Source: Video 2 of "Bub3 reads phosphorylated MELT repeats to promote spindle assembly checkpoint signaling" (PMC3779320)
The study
The authors ask how the checkpoint proteins Bub1 and Bub3 are recruited to kinetochores, where the kinase Mps1 phosphorylates MELT repeats of Spc105/Knl1. They combine purified proteins, crystallography and live imaging of budding yeast (Saccharomyces cerevisiae).

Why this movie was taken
It follows a mutant Bub3 in living, unsynchronised, dividing cells; a companion movie shows wild-type Bub3. The cells lack their own BUB3 gene and carry Bub3 with two arginines changed to alanine (R217A and R239A), fused to three copies of mCherry. Left panel: Mtw1-GFP, a subunit of the MIS12 kinetochore complex, marking kinetochores. Right panel: the mutant Bub3-mCherry in the same field. Both are shown in grey; cell outlines are also visible. Wide-field fluorescence, 60x objective, microfluidic chamber, 30°C. The printed clock runs from 0 to 180 min over 37 frames, so about 5 min per frame if evenly spaced. No scale bar is visible in the first and last frames.

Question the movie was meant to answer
Where is the mutant Bub3 in the cell relative to Mtw1, and does this change as cells go through their division cycles?

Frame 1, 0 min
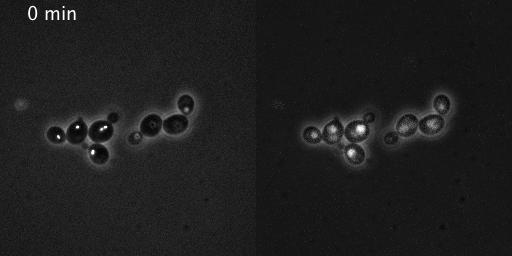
These budding yeast cells hold their 16 centromeres in clusters, so Mtw1-GFP marks many kinetochores as one or two compact dots inside a nucleus that stays closed through mitosis. In the normal checkpoint, Mps1 phosphorylates Spc105 MELT repeats on kinetochores not yet properly attached, and Bub3 with Bub1 docks there, helping generate the signal that delays anaphase. In the companion wild-type movie, Bub3 makes a sharp spot on the single Mtw1 cluster of cells that are about to bud or have a small bud, and is mostly a broad patch again once the Mtw1 dots have paired. The R217A/R239A mutant lacks two positive charges that could contact the phosphate, so the movie asks whether it can still form that early spot.

The cells are at different cycle stages. One mother with a small bud has two close Mtw1 dots, probably sister kinetochores pulled toward opposite poles of a short spindle; several neighbours have a single cluster, two of them with buds just emerging. Two larger cells in the other group lack a sharp Mtw1 dot, perhaps because their kinetochores are out of focus.

Mutant Bub3 forms a broad patch, probably nuclear, around the Mtw1 position, brightest in that small-budded mother and the cell beneath it. It shows no compact spot, even in the single-cluster cells with emerging buds, which suggests a mostly diffuse nucleoplasmic pool, though wide-field blur could hide a small bound fraction.

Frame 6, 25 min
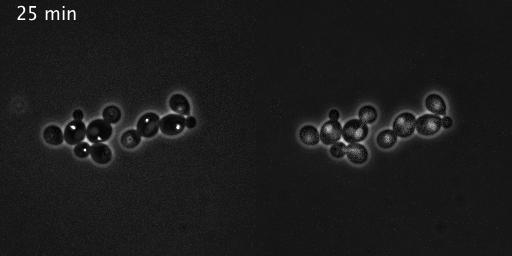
Three nuclei are dividing in this interval. The first pair, in the other group, is already in anaphase: at 5 min mother and bud each hold a sharp Mtw1 cluster, while mutant Bub3 lies on both sides of the neck between them, as a nucleus drawn through the neck would, rather than on the clusters. By 10 min the bud has a rounder Bub3 patch.

Two mothers in the left group follow. In the one that began with a small bud, the Mtw1 clusters stay close while the bud grows, and at 15 min the pair reaches into the neck. By 20 min a cluster sits at the neck and a fainter one at the far side of the mother, and by 25 min one sister cluster is deep in the mother, as expected once cohesin is cut and the spindle elongates. The mutant Bub3 patch goes from compact at the neck to a band across the mother, then a dimmer streak reaching through the neck. This is how a closed, stretching nucleus should look, so the dimming probably reflects spreading of its contents and supports a nucleoplasmic pool. No paired Bub3 dots appear before or during separation.

The mother below also has an Mtw1 cluster in its bud by 25 min, with mutant Bub3 stretched through the neck. The neighbour of the first pair starts a bud by about 10 min, with Bub3 still a broad patch.

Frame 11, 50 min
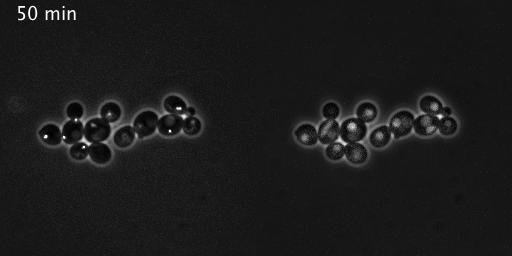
Another mother, in the other group, goes through anaphase here. Its Mtw1 clusters lie close together, pointing at the neck, at 30 min, span the mother by 35 min, and by 40 min one is in the bud, so sister separation takes only a frame or two. Mutant Bub3 changes from a compact patch to a long band and then dims; by 50 min the mother has a rounder patch again and the bud a fainter one. This fits a closed nucleus stretching and dividing, with no Bub3 dots tracking the Mtw1 clusters.

A mother in the left group is in anaphase by 50 min: one Mtw1 cluster is at the neck and the other at the far side of the cell, and Bub3 fills the space between them as a band rather than marking its ends.

In the first small-budded mother to divide, mutant Bub3 is compact and bright from 30 min, after anaphase, which is the wrong timing for checkpoint recruitment and probably reflects a rounded-up nucleus.

The uppermost cell buds from about 30 min, and its Mtw1 signal resolves into close dots by the neck by 50 min, beside a broad Bub3 patch.

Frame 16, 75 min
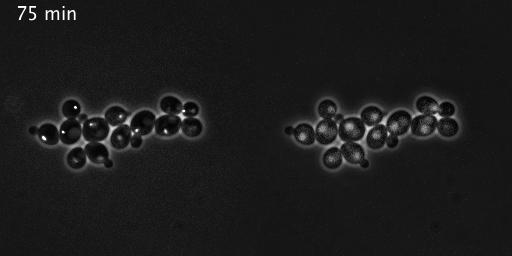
The left-group mother that was in anaphase at 50 min finishes dividing her nucleus. One Mtw1 cluster sits inside the upper bud from 55 min, and the bud then gains a faint, broad mutant Bub3 patch while the mother's patch rounds up, as expected when a closed nucleus divides and shares its soluble contents.

Several other cells grow new buds, including the leftmost and lowest ones, and these are the more informative cells. Bud emergence with a single Mtw1 cluster is when wild-type Bub3 makes its sharp spot in the companion movie, yet here the Bub3 patches stay broad through budding. That strengthens the case for lost kinetochore enrichment, though a brief recruitment between frames could be missed.

The uppermost cell of the other group keeps its Mtw1 clusters close together beside the neck while its bud enlarges, and only by 75 min do they lie across the neck, so anaphase is probably starting. Mutant Bub3 stays a broad patch that narrows toward the neck, with no paired dots. This is weaker evidence, because wild-type Bub3 is usually a broad patch at that stage too. Progress into anaphase does not test the checkpoint, because unperturbed yeast can divide without it (PMC11819610).

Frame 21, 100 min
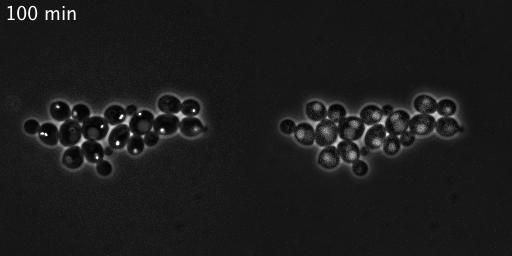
Three more nuclei divide here, again without Bub3 dots tracking the kinetochores. The uppermost cell of the right-hand group completes its separation by 80 min, with one Mtw1 cluster deep in the mother and one in the bud, which confirms that anaphase was starting at 75 min. The large mother beside that group is next: by 85 min she has one Mtw1 cluster on her far side and a fainter one inside her bud, while her mutant Bub3 patch still sits on her side of the neck, between the clusters. By 90 min that patch has dimmed and spread, and the bud holds an elongated Bub3 patch that then rounds up. Bub3 filling the middle while kinetochores lead at the ends is what nuclear content would do.

The first small-budded mother divides a second time. Her Mtw1 pair is clearly resolved at 85-90 min within one compact, bright Bub3 patch, and by 95 min one cluster is in her new bud while the Bub3 patch has dimmed and stretched toward it. Her two anaphases lie about 75 min apart, so this lineage cycles briskly with the mutant protein.

The lowest mother resolves two close Mtw1 dots at 95-100 min, and the leftmost mother also has a pair, probably bioriented sister clusters on short spindles; Bub3 is one broad patch in each. Wild-type Bub3 is usually broad at this stage too, so these pairs say little about docking by themselves.

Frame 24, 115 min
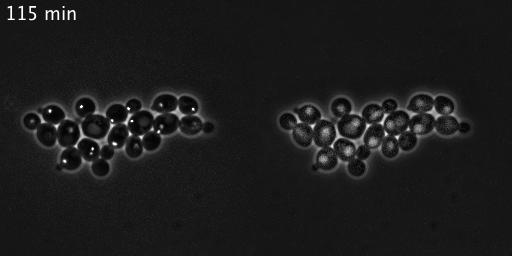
Two more cells enter anaphase, again with mutant Bub3 behaving like nuclear content rather than a kinetochore protein. The leftmost mother still has close Mtw1 clusters at 105 min; by 110 min one lies just inside her bud, while her Bub3 patch spreads into a band and then dims. The small-budded mother at the top centre holds paired Mtw1 dots beside the neck through 110 min, then splits them across it by 115 min as her compact Bub3 patch spreads out. Neither cell shows paired Bub3 dots before separation. In the right-hand group, the mother that divided at 30-40 min brings her Mtw1 clusters to a new neck between 105 and 115 min, so she is probably about to follow.

The lower mother waits: her Mtw1 dots stay close together, probably on a short spindle, while her bud grows and Bub3 fills one broad patch. Two neighbours start buds with their Bub3 patches unchanged and no spot on their single Mtw1 clusters, the stage at which wild-type Bub3 would be expected to dock visibly.

The large round grey bodies in the biggest cells appear in both panels, so they are probably vacuoles seen through the cell-outline contrast, not Bub3; only the smaller patch near Mtw1 should be read as nuclear.

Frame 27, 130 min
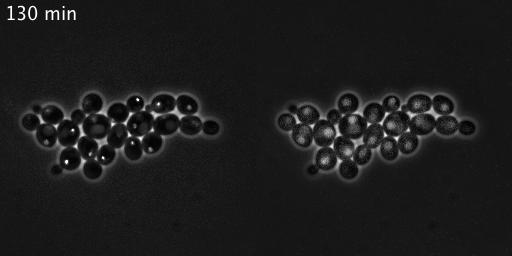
Two mothers go through anaphase, and mutant Bub3 again follows the nucleus rather than the kinetochores. The right-hand mother whose Mtw1 clusters were at her neck has separated them by 120 min, with one in the mother and an out-of-focus one in the bud, while her Bub3 patch presses against the neck and the bud gains a diffuse patch that rounds up. The mother in the middle of the group follows. Her compact Bub3 patch is still intact at 120 min; by 125 min an Mtw1 cluster lies in her bud while Bub3 reaches through the neck toward it, and by 130 min the bud has its own faint, broad patch and the mother's has dimmed.

The top-centre division reaches its next stage: the bud keeps one sharp Mtw1 dot and gains a small Bub3 patch, probably its daughter nucleus rounding up. The leftmost mother's Bub3 also becomes more compact beside her Mtw1 cluster.

The lower mother still has not divided her nucleus. Her bud is large but holds no visible Mtw1 cluster, and Bub3 stays a broad patch facing the neck. That wait might mean a delay, but it cannot be attributed to checkpoint activity here.

Several small buds grow while their mothers' Bub3 patches remain diffuse, so the kinetochore enrichment that wild-type Bub3 shows around early budding is not seen here.

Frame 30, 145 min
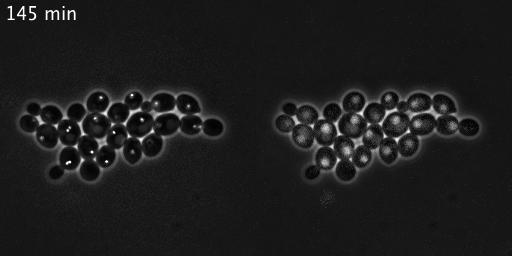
Several cells bring their kinetochores into the configuration just before anaphase, and no new division is clear. In the lowest-left mother, whose small bud is enlarging, the single Mtw1 dot resolves into a close pair by 135-140 min, probably sister kinetochore clusters being pulled apart on a newly formed short spindle. Another mother above her also shows paired dots by 140-145 min. In both, mutant Bub3 stays one patch without a matching pair. Wild-type Bub3 is usually a single patch at this stage too, so the absence of paired Bub3 dots is expected with or without the mutation. The more telling frames are the earlier ones, when the lowest-left mother had one Mtw1 cluster and a new bud but no Bub3 spot.

The lower mother still holds her kinetochores on her side of the neck, with Bub3 facing it and no Mtw1 cluster in her large bud. The rightmost mother is similar: her Mtw1 signal sharpens beside the neck of a large bud by 140 min and lines up with it by 145 min, while Bub3 gathers into one patch beside the neck.

Two other cells become pointed at one end by 145 min, probably polarised growth starting new buds, with their diffuse Bub3 patches little changed.

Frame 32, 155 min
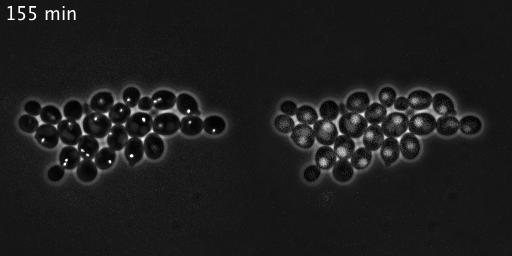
The rightmost mother completes her chromosome segregation in about two frames, and mutant Bub3 again moves as nuclear content. At 145 min her Mtw1 cluster faces the neck; by 150 min one cluster has entered the large bud, and by 155 min it lies deep inside while another remains in the mother. Her Bub3 patch fades and spreads, and the bud gains a broad one, as expected when a closed nucleus divides.

Two mothers appear to be aligning their spindles for division. The lowest-left mother's paired Mtw1 dots turn to point toward her bud, and an upper-right mother develops close dots in line with hers. Bub3 remains one patch in each, without a matching pair. The lower mother still keeps her Mtw1 dots in the mother, beside a bright Bub3 patch and an empty bud.

The two pointed cells now carry tiny buds, supporting the earlier guess of polarised growth, and their Bub3 patches persist unchanged.

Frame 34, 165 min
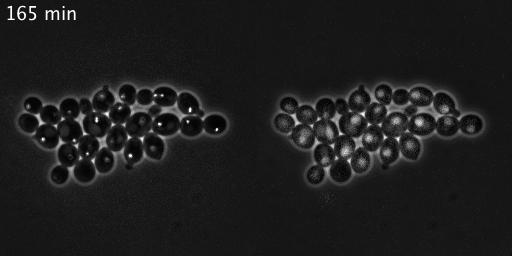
Three mothers carry their nuclei through anaphase, and in each the mutant Bub3 stretches and divides with the nucleus. The lowest-left mother, whose paired Mtw1 dots already pointed at her bud, has a cluster in that bud by 160 min. Her compact, bright Bub3 patch becomes a dimmer streak at the neck, then the bud gains a faint, broad patch. That loss of brightness fits nuclear contents being spread and shared, so her earlier bright patch probably reflected a compact nucleus. The small mother at the upper left does the same, while the larger mother nearby forms a long Bub3 band and has an Mtw1 cluster in her upper bud by 165 min.

The lower mother still has Bub3 facing the neck and no Mtw1 cluster in her large bud. The upper-right mother keeps close Mtw1 dots within a single Bub3 patch, again without a matching pair.

One upper cell starts a bud and a lower-right cell becomes pointed, with their broad Bub3 patches little changed.

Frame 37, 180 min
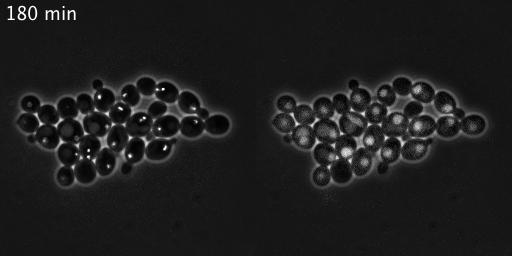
The first small-budded mother of the movie, now in the middle of the group, probably enters her third anaphase as the movie ends. Her Mtw1 dots are paired at 175 min within a compact mutant Bub3 patch; at 180 min a cluster sits at the far edge of the cell and Bub3 forms a long diagonal band, the stretched-nucleus form seen in earlier divisions. Her anaphases lie about 75 and 85 min apart, so carrying the mutant does not by itself stop the cycle. Her neighbour, which had such a band at 165 min, now has a smaller patch, consistent with her nucleus rounding up after division.

The lower mother still holds paired Mtw1 dots on her side of the neck, with one bright Bub3 patch and no cluster in her large bud. That bud appeared at about 65 min, so she has waited about 115 min, against roughly 25-60 min from bud to anaphase in the other cells that could be followed. She divided normally at 20-25 min, and the daughter from that division has also segregated her own chromosomes, so the delay belongs to this one cycle. Its cause is not shown, and her bright patch could still hide weak binding.

The pointed lower-right cell now carries a small bud, and her nuclear Bub3 patch shifts toward it, probably as microtubules draw the nucleus to the neck.

Across the movie, R217A/R239A Bub3 remains nuclear without the sharp kinetochore spots that wild-type Bub3 makes in the companion movie, fitting a role for these arginines in docking.

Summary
Budding yeast gather their kinetochores into Mtw1 clusters inside a nucleus that stays closed through mitosis. Wild-type Bub3 is known to dock with Bub1 on phosphorylated Spc105 MELT repeats. Here the R217A/R239A Bub3 instead forms a broad patch, probably nucleoplasm, in budding and dividing cells alike. Mothers bring close Mtw1 pairs to the neck, then separate them within one or two frames: one pair of cells at 0-5 min, two mothers at 15-25 min, and others at 30-40, 45-55, 75-80, 80-85, 90-95, 105-115, 115-120, 120-125, 145-155, 155-165 and probably 175-180 min. At each division the Bub3 patch stretches into a band or streak and dims, then bud and mother each regain a rounder patch, as expected when a nucleus divides and shares its contents. Nine cell bodies at the start, apart from buds just emerging, become just over thirty, buds included. The first small-budded mother passes anaphase three times, about 75-85 min apart, so these cells proliferate without detectable Bub3 enrichment at kinetochores. One lower mother stands apart, holding her kinetochores, mostly as a visible pair, without segregation from 95 min to the end.

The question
The mutant Bub3 is in the nucleus but is not visibly concentrated on Mtw1-marked kinetochores, and its position follows the nucleus through the cycle. The best evidence is in cells that are budding or have small buds and hold a single Mtw1 cluster. In the wild-type companion movie, Bub3 makes a sharp spot on the cluster at just this stage: among the 60 sharpest coincidences of the two signals there, roughly three quarters are real spots inside cells. The same search in the mutant found none, only bright edges where cells touch. Paired Mtw1 dots in a single Bub3 patch, such as those at 85-90 min, are weaker evidence, because wild-type Bub3 is usually a broad patch by then too. In anaphase at 5, 50 and 85 min, Bub3 lies between the separated Mtw1 clusters, as nuclear content should. The movies answer clearly for strong enrichment and only partly for weak or brief binding. They do not test checkpoint function.

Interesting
First, the lower mother's bud appears at about 65 min, yet she has not segregated her kinetochores 115 min later, against roughly 25-60 min in the other cells followed. She divided normally at 20-25 min, and the daughter of that division segregated her own chromosomes at about 160 min, so this is not a fixed block in every mutant cell. She could have a metaphase delay, damage, or a missegregated chromosome; cells without BUB3 have prolonged metaphase and more chromosome missegregation (PMC11819610). My confidence is high that she is delayed and low for the cause. Timing many wild-type, mutant and bub3Δ cells, with securin and a tagged chromosome, would test it.

Second, Bub3 stays nuclear without visible docking. The triple-mCherry fusion is probably too large to diffuse freely through pores, so active import or nuclear partners such as Bub1 or Mad3 may hold it there. Other work in yeast finds that Bub1 and Bub3 each need the other to stay on kinetochores (PMC8184001), so the mutation might act through MELT binding or by weakening the Bub1 complex. Pull-downs of Bub1 with mutant Bub3, and binding of each to phosphorylated MELT peptide, would separate these.

Third, Bub3 patches are often brightest before anaphase, then dim, and wild-type cells show a similar bright patch, so this does not come from the mutation. Nuclear shape and focus probably explain it, but altered abundance is possible. Z-stacks with a neutral nuclear marker would distinguish them.

